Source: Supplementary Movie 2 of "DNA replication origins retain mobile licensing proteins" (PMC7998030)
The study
The authors use purified budding yeast proteins, a dual-beam optical trap and confocal scanning to follow DNA replication licensing proteins on single DNA molecules in vitro. There are no cells in the movie. ORC, the origin recognition complex, is the protein that binds replication origins.

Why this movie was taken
It is one of two example movies of ORC alone on DNA. A 21.2 kbp DNA molecule is held between two beads, incubated with ORC, then imaged, normally in a protein-free channel at 30°C and 2 pN tension. ORC carries the dye JF549 through a HaloTag on its Orc3 subunit; green is JF549 fluorescence. The DNA is not labelled and runs horizontally; scans can include the bead edges at the two ends. One panel, one frame every 0.6 s, printed clock 0.0 to 37.8 s, scale bar 500 nm. The original pixel size is 50 nm. The movie's description does not state the nucleotide (ATP or ATPγS), whether Cdc6 was present, or which origin sequence the DNA carried.

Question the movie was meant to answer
How does the position of labelled ORC along the DNA behave over time?

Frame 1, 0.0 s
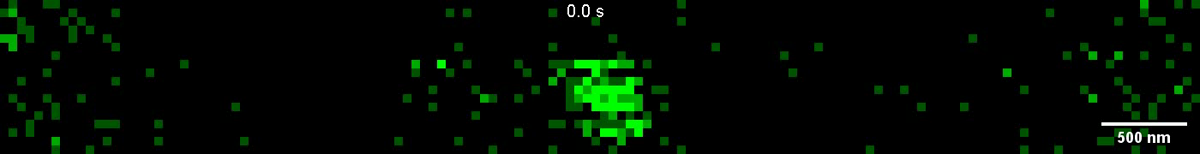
ORC, the six-subunit complex (Orc1–6) that marks budding yeast replication origins, is bound to a single DNA molecule stretched between two beads. In other work, ORC binds ATP, partly encircles and bends the DNA, and recognises the ARS consensus sequence, but it also has substantial affinity for non-origin DNA. With Cdc6 it then recruits Cdt1–Mcm2-7, so that two MCM helicase rings are loaded as an inactive double hexamer. Here MCM is absent, so the movie tests ORC's own behaviour: whether it stays at one site, slides along the duplex, or dissociates. Normally the imaging channel holds no free protein, so a change in position would come from ORC already bound.

At 0.0 s, JF549 on Orc3 reports one main ORC focus near the middle of the tether. The DNA toward the right-hand bead is almost empty, and toward the left-hand bead only a faint, scattered patch of counts lies about 0.9 µm from the focus, far too weak and diffuse to count as a second labelled ORC. The sparse counts at the two ends are probably bead-edge background. The focus is about 500 nm across, roughly 1.6 kbp of DNA at this tension, but that width is mostly optical blur and far exceeds one ORC footprint. The focus could therefore hold one ORC or several close together. A single frame cannot show whether it is mobile, or whether it sits at an origin.

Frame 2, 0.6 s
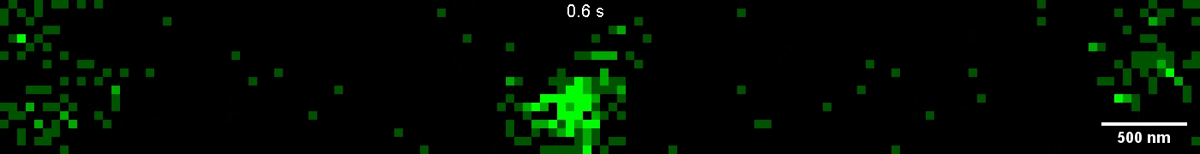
ORC has probably moved along the DNA without letting go: the Orc3 focus is still single and of similar brightness, but its centre lies about 200 nm closer to the left-hand bead, equivalent to roughly 0.6 kbp. The bead-edge signals show no matching shift, so movement of the whole tether is an unlikely cause. Thermal motion of the DNA should move a bound protein along its axis by only tens of nanometres at 2 pN. The focus also sits slightly lower across the DNA, and that sideways component more likely reflects fluctuation of the tether and low photon counts.

One-dimensional sliding, with ORC held loosely around the duplex and driven by thermal energy, would explain such a shift. A short hop would look the same at 0.6 s per frame. Unbinding and replacement by another ORC is less likely if the channel is protein-free. One noisy step cannot yet distinguish random diffusion from directed movement.

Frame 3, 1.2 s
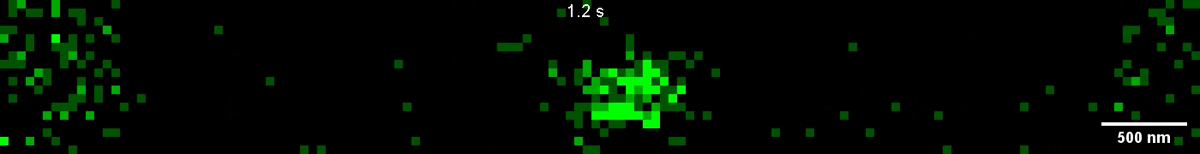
ORC has probably reversed direction on the DNA, which favours diffusion over steady one-way movement. The Orc3 focus now lies about 330 nm closer to the right-hand bead, roughly 1.1 kbp back along the duplex and slightly beyond its starting position. A thermally driven slide, with ORC bound loosely enough to pass over non-origin sequence, readily produces such back-and-forth steps. DNA-bound ORC hydrolysing ATP to walk one way would not be expected to reverse like this, although two steps are few.

The sparse bead-edge counts show no shift beyond their own scatter. A slowly moving ORC in the companion movie jitters by only 20–45 nm between scans, so localisation error and ordinary tether motion together fall far short of this step. Most of it therefore belongs to ORC. The focus remains single and bright overall, giving no sign that ORC has dissociated. Its patchy, two-part appearance is probably photon noise or movement during the scan, and does not establish two separate ORCs.

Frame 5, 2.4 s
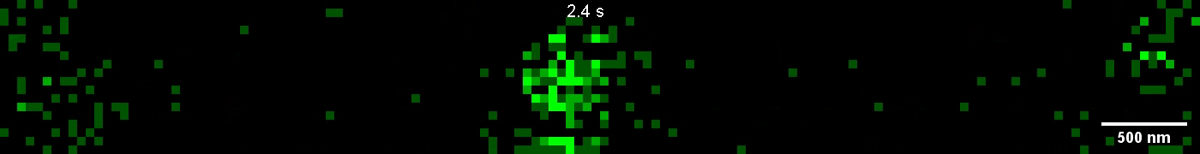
ORC has turned back toward the left-hand bead while apparently staying on the DNA, which adds to the case for thermally driven diffusion. The Orc3 focus shifted by under 100 nm by 1.8 s, then by almost 300 nm by 2.4 s, together roughly 1.2 kbp of duplex. The bead-edge signals barely moved, so tether drift cannot explain most of this. Such uneven steps suit a random walk: ORC's contacts probably loosen enough to slide or make short hops, with no stable capture at one sequence so far. The few steps suggest a diffusion coefficient of several hundredths of a µm²/s, with a wide margin because four steps are so few; localisation error, only a few tens of nanometres, adds little.

At 2.4 s the focus is more broken up and spread across the DNA, with a separate strip at the scan's lower edge. Because that strip lies at the same position along the duplex, sideways DNA fluctuation during the scan, or dye blinking, explains it better than a second ORC farther along. The total signal is about the same as before, so the spreading hides no bleaching or dissociation.

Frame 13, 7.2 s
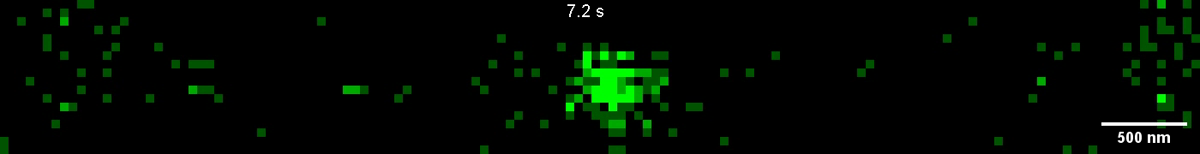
ORC is still on the DNA and moving slowly. From 2.4 to 5.4 s its Orc3 focus wandered about 140 nm (0.5 kbp) toward the right-hand bead and back again. That is more than the 20–45 nm jitter of a slowly moving ORC in the companion movie, so ORC probably kept sliding rather than stopping. It held until 6.0 s, then shifted about 280 nm toward the right-hand bead by 7.2 s, roughly 0.9 kbp, in two similar steps. That returns it close to its 0.0 s position.

Movement that reverses with little net gain still fits diffusion. This interval alone gives about 0.006 µm²/s, several times below the first four steps. ORC may alternate between holding the duplex tightly and loosening enough to slide, but a random walk with one unchanging mobility also has quiet stretches, and these are few steps.

The signal dimmed to roughly half at 4.2 and 6.0 s and recovered by the next scan each time, so blinking or DNA fluctuation during the scan explains it better than bleaching or dissociation.

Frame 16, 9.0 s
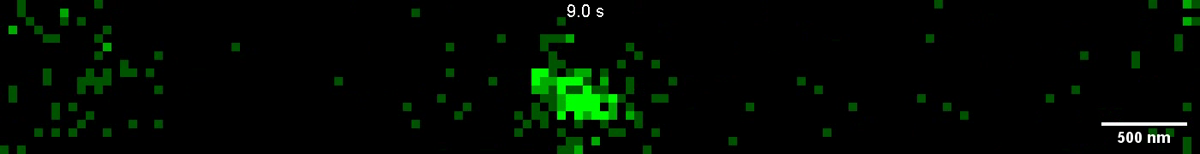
ORC has slid back toward the left-hand bead without leaving the DNA. The Orc3 focus held nearly still until 7.8 s, moved about 200 nm (0.6-0.7 kbp) by 8.4 s, then shifted little by 9.0 s. The bead-edge counts do not follow it, so this movement probably belongs to ORC rather than the tether.

One larger step between small ones again fits diffusion near 0.01 µm²/s, including localisation error, but is too little to prove that ORC switches between tight and loose binding. ORC is back near the stretch it occupied around 2.4-5.4 s. A random walk often revisits sequence, so this need not mark a preferred site.

The focus slants one way at 8.4 s and the other at 9.0 s. Because each image is scanned point by point, ORC or the DNA may have moved during the scan; two nearby ORCs remain possible. Its sustained brightness gives no sign of bleaching or dissociation.

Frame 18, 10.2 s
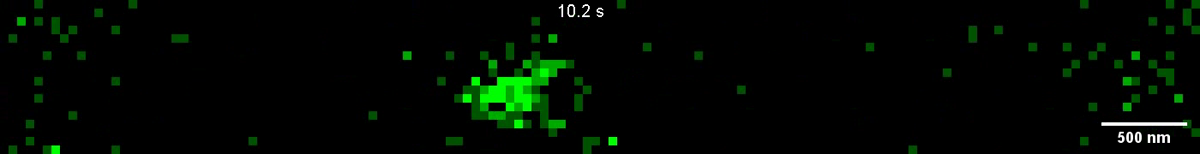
ORC has slid farther toward the left-hand bead than at any point noted so far, still without visibly leaving the DNA. The Orc3 focus moved about 100 nm by 9.6 s. The sparse bead-edge counts seem to shift the same way, but they are too few to show real tether drift, and the step exceeds the 20–45 nm jitter of a slowly moving ORC in the companion movie. ORC then moved about 260 nm, roughly 0.9 kbp, by 10.2 s while the bead edges held nearly steady, so this movement is probably its own.

Two or three leftward moves in a row are still compatible with an unbiased random walk, given the earlier reversals. A 260 nm step would be uncommon at 0.01 µm²/s, so that estimate probably suits only the quiet stretches; mobility may be somewhat higher overall, or vary as ORC's grip on the duplex changes.

The focus was broader and brighter across the DNA at 9.6 s but compact again by 10.2 s, suggesting DNA fluctuation during the scan rather than another ORC arriving.

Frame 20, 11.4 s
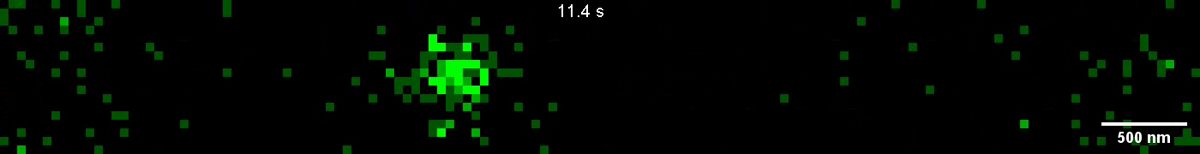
ORC made its largest displacement so far along the DNA, and again it reversed first. The Orc3 focus slid about 180 nm back toward the right-hand bead by 10.8 s, then about 540 nm (roughly 1.8 kbp) toward the left-hand bead by 11.4 s, passing its previous leftmost position. The bead-edge counts show no comparable leftward shift, so ORC itself probably moved on the duplex.

The right-then-left order breaks the earlier leftward run and weakens any case for directed movement. A 540 nm step in 0.6 s would be very unlikely at 0.01 µm²/s, so that estimate was too low for the whole track; a few hundredths of a µm²/s fits better. ORC probably slides with little sequence hold, perhaps with variable grip, although brief release and rebinding nearby would look the same.

The focus was brighter at 10.8 s than at 11.4 s but kept the same width along the DNA, within the usual scan-to-scan variation, with no second focus to suggest that ORC split or was replaced.

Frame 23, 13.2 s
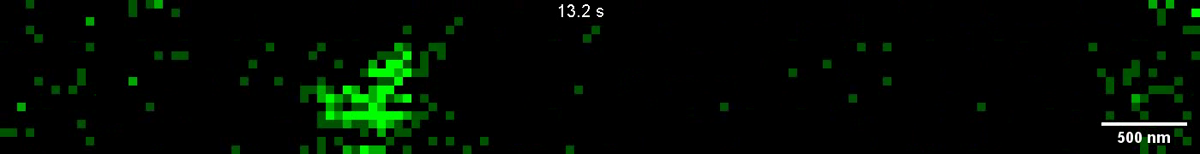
ORC paused on the DNA, then made another large shift toward the left-hand bead, its farthest excursion that way so far. From 11.4 to 12.6 s the Orc3 focus stayed within about 50 nm, no more than localisation error and tether motion allow. By 13.2 s it lay about 500 nm (roughly 1.5 kbp) farther along, while the bead-edge counts shifted little, so ORC itself probably moved.

ORC has now drifted over a micrometre left of its starting position, still within reach of unbiased diffusion at a few hundredths of a µm²/s. At that rate, though, two single steps of about 500 nm amid near-pauses are more than expected. Variable grip is therefore more plausible, with ORC loosening to slide quickly or hop, but the sample is small.

The slanted focus at 13.2 s suggests ORC moved while being scanned, though two nearby ORCs moving together remain possible. Sustained signal gives no sign of bleaching or dissociation.

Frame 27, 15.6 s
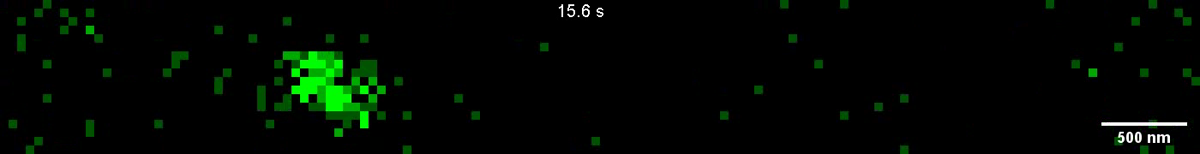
ORC is still diffusing on the DNA and has reached its closest point yet to the left-hand bead. The Orc3 focus moved only about 50 nm by 13.8 s, went about 200 nm back toward the right-hand bead by 14.4 s, and barely moved by 15.0 s. It then shifted roughly 350 nm (about 1.1 kbp) left by 15.6 s. The bead-edge counts are too sparse at 15.6 s to exclude some tether motion, but probably not enough to account for that step.

These steps still fit a few hundredths of a µm²/s. Their intermediate sizes look less like clean pauses and jumps, so the case for variable grip is no stronger, and nothing suggests that one sequence has captured ORC.

The focus now slants opposite to its tilt at 13.2 s. Two ORCs holding still on straight DNA would lengthen the focus along the duplex rather than tilt it, so movement during the scan explains this better. The brief gap in the focus at 15.0 s closed by 15.6 s, giving no sign of dissociation.

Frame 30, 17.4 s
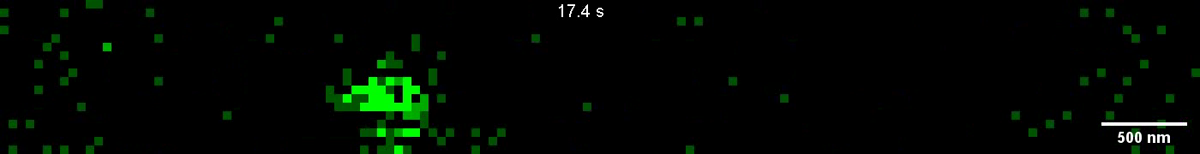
ORC paused near its leftmost position, then slid back toward the right-hand bead, still on the DNA. The Orc3 focus moved only about 20 nm per frame until 16.8 s, within localisation error, then about 300 nm (roughly 0.9 kbp) by 17.4 s, returning near its 15.0 s position. The bead-edge counts, if anything, shift inward at the right-hand bead, opposite to ORC, so tether drift is an unlikely cause.

ORC turned back with roughly a micrometre of DNA apparently left before the left-hand bead, so the bead probably did not block it. An unbiased walk explains the reversal, and these steps again give a few hundredths of a µm²/s. The brief hold is too short to show sequence capture.

The focus brightened at 16.2 s, dimmed at 16.8 s, and at 17.4 s has a dark band with signal on both sides at similar positions along the duplex. Dye blinking or sideways DNA motion during the scan probably explains this better than dissociation or exchange of ORC.

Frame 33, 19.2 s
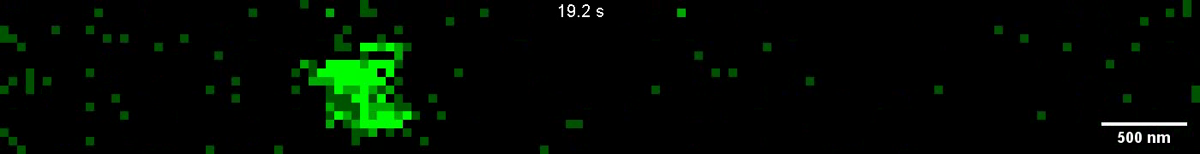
ORC stayed near where it was at 17.4 s for about a second, then slid back toward the left-hand bead, still bound to the DNA. The Orc3 focus moved no more than about 50 nm per frame until 18.6 s, within localisation error and tether motion, then about 200 nm (roughly 0.6 kbp) by 19.2 s. The bead-edge counts show no clear matching shift, though they are sparse. ORC remains short of its leftmost position.

These three steps alone suggest about 0.01 µm²/s, but that is too few to show that ORC has slowed. They fit an unbiased walk with no lasting capture at one sequence.

The dark band at 17.4 s was gone by 18.0 s, supporting a transient cause. The focus was dim and scattered at 18.0 s, then became bright and zigzagged by 19.2 s, probably reflecting blinking and movement during the scan. One bright frame does not establish that another ORC has joined, and no second focus is visible.

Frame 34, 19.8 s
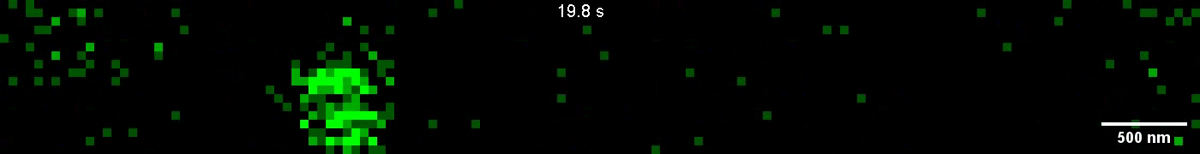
ORC stayed on the DNA and slid about 125 nm (roughly 0.4 kbp) farther toward the left-hand bead. That is a short step for this ORC but more than the 20–45 nm jitter of a slowly moving ORC in the companion movie, so it is probably mostly ORC's own movement. The bead-edge counts are too sparse to exclude a small tether contribution. Two leftward steps in a row are ordinary for a random walk, so this neither shows directed movement nor changes the mobility estimate.

The Orc3 focus is less bright than at 19.2 s, but it has only returned to its typical level, and it was as bright at 4.8 s. This further weakens the idea that another ORC had joined: a lasting second labelled complex should have kept the signal high, although a dye that joined and then bleached could look the same. The focus also shifted sideways and now reaches the scan's lower edge, so a little of its light may have been cut off. Nothing here suggests bleaching or dissociation. The zigzag of 19.2 s is gone, consistent with movement during that scan rather than a stable ORC arrangement.

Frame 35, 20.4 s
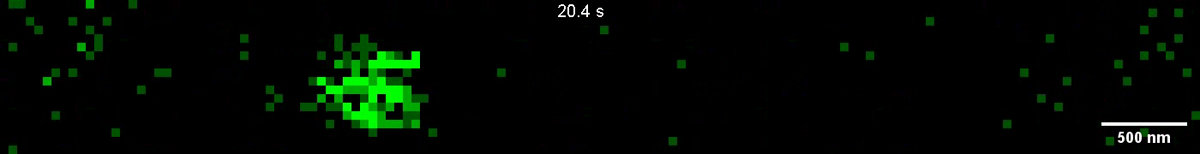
ORC has reversed again and slid about 180 nm (roughly 0.6 kbp) back toward the right-hand bead, still bound to the DNA. That undoes more than half of its two previous leftward steps, as an unbiased random walk readily would, and further weakens any case for directed movement. The sparse bead-edge counts show no matching rightward shift, so most of this step is probably ORC's own. Its size fits the earlier estimate of a few hundredths of a µm²/s or somewhat less, and ORC again left the stretch it had just reached without being captured there.

The Orc3 focus has also moved back from the scan's lower edge and is whole again. Its total signal is about the same as at 19.8 s, so clipping at the edge had removed little light then. ORC shows no sign of dissociation or bleaching, and its irregular outline does not resolve into two complexes.

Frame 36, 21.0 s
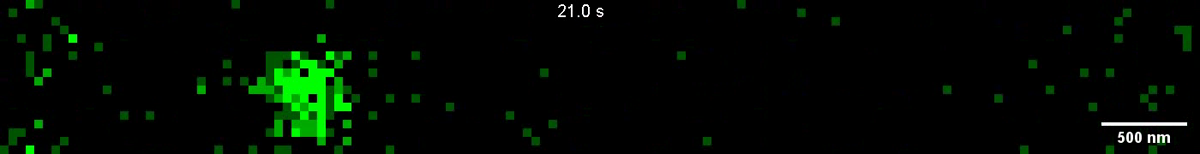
ORC has reversed once more and slid about 400 nm (roughly 1.2 kbp) toward the left-hand bead, probably its farthest excursion that way so far, without leaving the DNA. The bead-edge counts show no comparable leftward shift, so most of this movement is probably ORC's own.

A step this large is uncommon but expected occasionally at a few hundredths of a µm²/s, so that estimate still holds. ORC's net leftward progress since the start has come through repeated reversals, as an unbiased walk allows, so it still does not show directed movement. ORC has now passed the stretch where it paused at 15.6-16.8 s, which makes lasting capture by a sequence there unlikely. It still has roughly a micrometre of DNA before the bead.

The Orc3 focus remains bright and single, and became more compact along the duplex. ORC therefore probably moved mostly between scans, with no sign of bleaching, dissociation or separation into two complexes.

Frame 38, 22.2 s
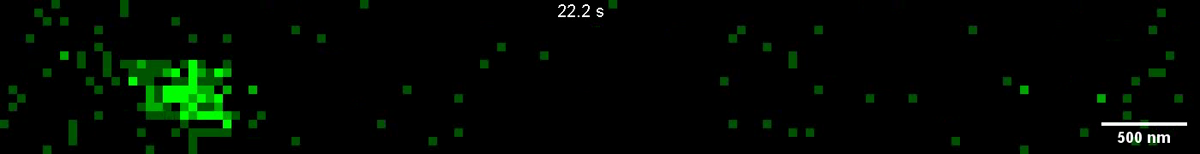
ORC has slid rapidly toward the left-hand bead and now sits farther that way than at any earlier point, still on the DNA. Its Orc3 focus moved about 200 nm by 21.6 s, then about 500 nm by 22.2 s, together roughly 2.3 kbp of duplex. The bead-edge counts show no matching shift by 21.6 s, and at 22.2 s the focus is too close to the left ones for a clean comparison, but ORC itself probably moved.

With the 400 nm step before, ORC has covered about 1.1 µm in three leftward steps. An unbiased walk with ORC's step sizes would include a three-step run this long in roughly one track in ten, so it needs neither variable grip nor a push. The many earlier reversals still favour diffusion over directed movement, although this short run cannot exclude a temporary bias, such as residual flow.

The focus is now close to the bead-edge counts, with perhaps half a micrometre of DNA left, so the bead may soon limit movement. The slanted focus at 21.6 s suggests movement during that scan, and the modest dimming does not establish bleaching or dissociation.

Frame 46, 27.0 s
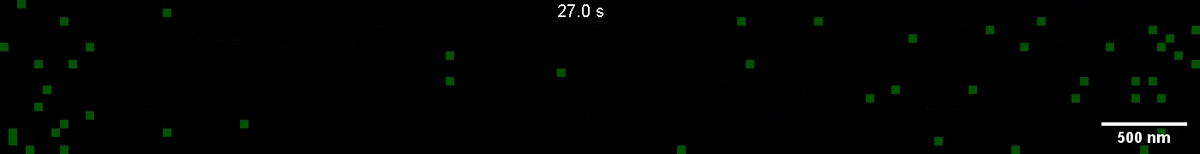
ORC kept moving near the left-hand bead, turned back once, and its JF549 signal then vanished abruptly. The Orc3 focus shifted only about 60 nm by 22.8 s. It then slid about 180 nm closer to the bead by 23.4 s, its farthest excursion, and about 230 nm back by 24.0 s, to end within 50 nm of its 22.2 s position at 24.6 s. ORC therefore had not stopped or been captured by a sequence here. The bead may have limited its movement, but an unbiased walk reverses like this anyway.

The focus had near-normal brightness at 24.6 s, was gone by 25.2 s and is still absent at 27.0 s, with only sparse background along the DNA. Loss within one 0.6 s interval, leaving no residual focus, favours a single labelled ORC, weakening the idea of two nearby complexes. Bleaching of its one dye or dissociation would look identical. A long dark state remains possible, though earlier dimming recovered faster. Sliding out of sight against the bead is unlikely, because ORC had just moved away from it. Bead-edge counts persist at both ends, so general loss of detection is unlikely, but the unlabelled DNA could have broken unseen.

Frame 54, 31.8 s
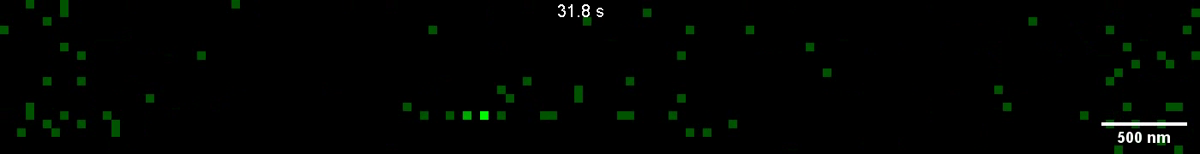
No ORC visibly remains on the DNA. Since the loss at 25.2 s, the Orc3 focus has not returned, including near the left-hand bead where it was last seen. More than 6 s of darkness is far longer than ORC's earlier dimming, but does not rule out a dark state: in the companion movie an ORC focus nearly vanished for about 9 s and then partly recovered at the same place. Bleaching of the one JF549 and dissociation of ORC also remain indistinguishable: a bleached ORC could still be sliding unseen.

Two brief signals are not convincing rebinding. Near the right-hand bead at 30.0 s, and along mid-tether at 31.8 s, counts are concentrated in a single scan line. A DNA-bound ORC would fill several lines, as the earlier focus did. Labelled protein or free dye drifting quickly through the scanned spot is a likelier source, so the channel may not be entirely protein-free, as I had assumed. The 30.0 s streak was gone by 30.6 s, whereas the 31.8 s one still needs a following scan. Bead-edge counts persist, so the beads have probably stayed in place.

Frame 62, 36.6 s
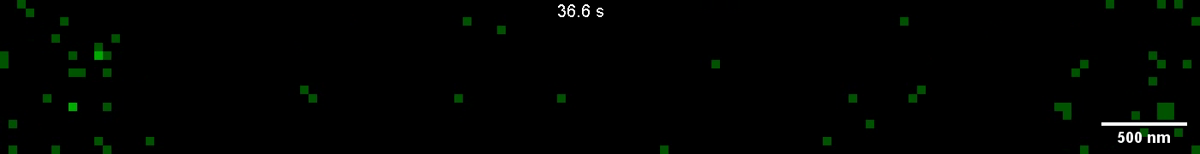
No ORC visibly returned to the DNA, and the brief mid-tether signal at 31.8 s was not lasting rebinding: it was gone by 32.4 s and did not recur. A labelled protein or dye passing through remains a plausible source, but two isolated streaks are weak evidence that the channel contains free ORC. Bright single counts at the bead edges, including those near the left-hand bead at 36.6 s, change from scan to scan and form no focus like the earlier one.

The Orc3 signal has now been absent for over 11 s in the scans examined, so a dye dark state is increasingly unlikely, but bleaching and dissociation still cannot be separated. The visible track therefore sets only a minimum: this ORC stayed on the DNA for about 24 s, moving back and forth without lasting capture at one sequence. Whether that DNA included an origin, and which nucleotide ORC carried, remain unknown.

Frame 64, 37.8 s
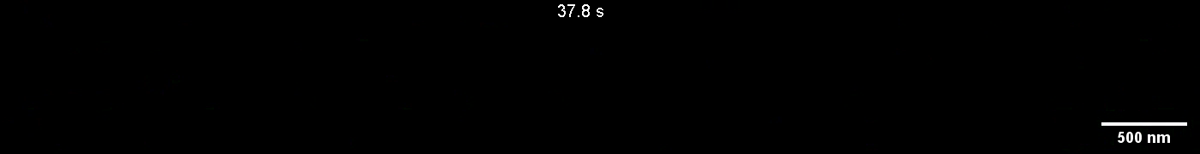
ORC did not visibly return to the DNA before the recording ended. At 37.2 s the tether still carries only scattered single counts and no Orc3 focus, while the bead-edge background persists. At 37.8 s every count disappears, at both bead edges as well as along the DNA, so this is probably an empty final scan or the end of illumination, and it says nothing about ORC. The loss at 25.2 s was different: only the ORC focus went and the bead-edge counts stayed, so that was a change in ORC or its dye.

The movie's answer is therefore the track up to about 24 s. One ORC focus, probably a single complex, wandered back and forth over more than 2 µm without being held at one sequence, best explained by thermal diffusion along the duplex. Whether ORC then dissociated or its dye bleached remains open, and one track cannot show how ORC behaves at an origin.

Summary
In budding yeast, ORC marks replication origins and, with Cdc6 and Cdt1, loads MCM helicases. Here ORC is on DNA without MCM, so the movie shows ORC's own hold on the duplex. A single Orc3 focus, probably one complex, started near mid-tether at 0.0 s and wandered within a few hundred nanometres until about 9 s. It then moved in uneven steps toward the left-hand bead, with large shifts at 11.4, 13.2, 21.0 and 22.2 s. It turned back repeatedly, for example at 10.8, 14.4, 17.4 and 20.4 s. By 22.2 s it lay about 2.4 µm (roughly 8 kbp) from its start. Thermal diffusion along the duplex, by sliding or short hops, explains this best, at about 0.04 µm²/s. ORC then moved about 0.2 µm closer to the bead by 23.4 s and back by 24.0 s. The focus was gone by 25.2 s, through bleaching or dissociation, and did not return. At 37.8 s the scan is empty even at the beads and says nothing about ORC.

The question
The movie answers clearly for this one focus: ORC did not stay put. It moved back and forth along the DNA while remaining associated for about 24 s, with no lasting capture at one sequence. The frames at 0.0, 9.0, 17.4 and 21.0 s show the net shift; 19.8, 20.4 and 21.0 s show reversal. The sparse bead-edge counts do not move with it. In the companion movie, described as slowly diffusive, an ORC focus jitters by only 20–45 nm between scans, against steps averaging about 210 nm (root mean square) here. Neither the tether nor localisation error is therefore the main cause.

The movie answers only partly for ORC in general. With its companion, it shows that individual ORCs differ in mobility, but not how many are mobile or why. Related work finds that yeast ORC diffuses rapidly on bare DNA and is halted by origin sequences (PMC10593741); whether this DNA carried an origin is not stated. After 25.2 s, position is unknown.

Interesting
First, ORC alternated near-pauses (11.4–12.6 s, 15.6–16.8 s) with steps near 500 nm. It may switch between tight and loose grip, perhaps with nucleotide state or ring opening. Confidence is low: localisation error is too small to create the pattern, but the steps as a whole still fit a random walk with one mobility. Many tracks, faster scans, ATP against ATPγS, and ATPase or DNA-contact mutants would test this. Varying salt would help separate hopping from sliding.

Second, the five steps above 350 nm all went toward the left-hand bead, although two of about 330 nm went the other way. The net shift is nearly twice that typical of an unbiased walk with these step sizes, which chance produces in roughly 8% of such tracks. Residual flow or sequence preference is possible. Confidence in a real bias is low. Reversing DNA orientation and flow would separate them.

Third, the focus vanished within one interval, from near-normal brightness. That favours one labelled ORC (moderate confidence) but leaves its fate open. In related work with another dye, ORC signals were usually lost sooner than bleaching alone predicts, implying dissociation (PMC10593741). In the companion movie, however, a focus nearly vanished for about 9 s and partly recovered, so dye behaviour matters too. Varying laser power and frame interval would separate bleaching from dissociation; a second label on another subunit would help.

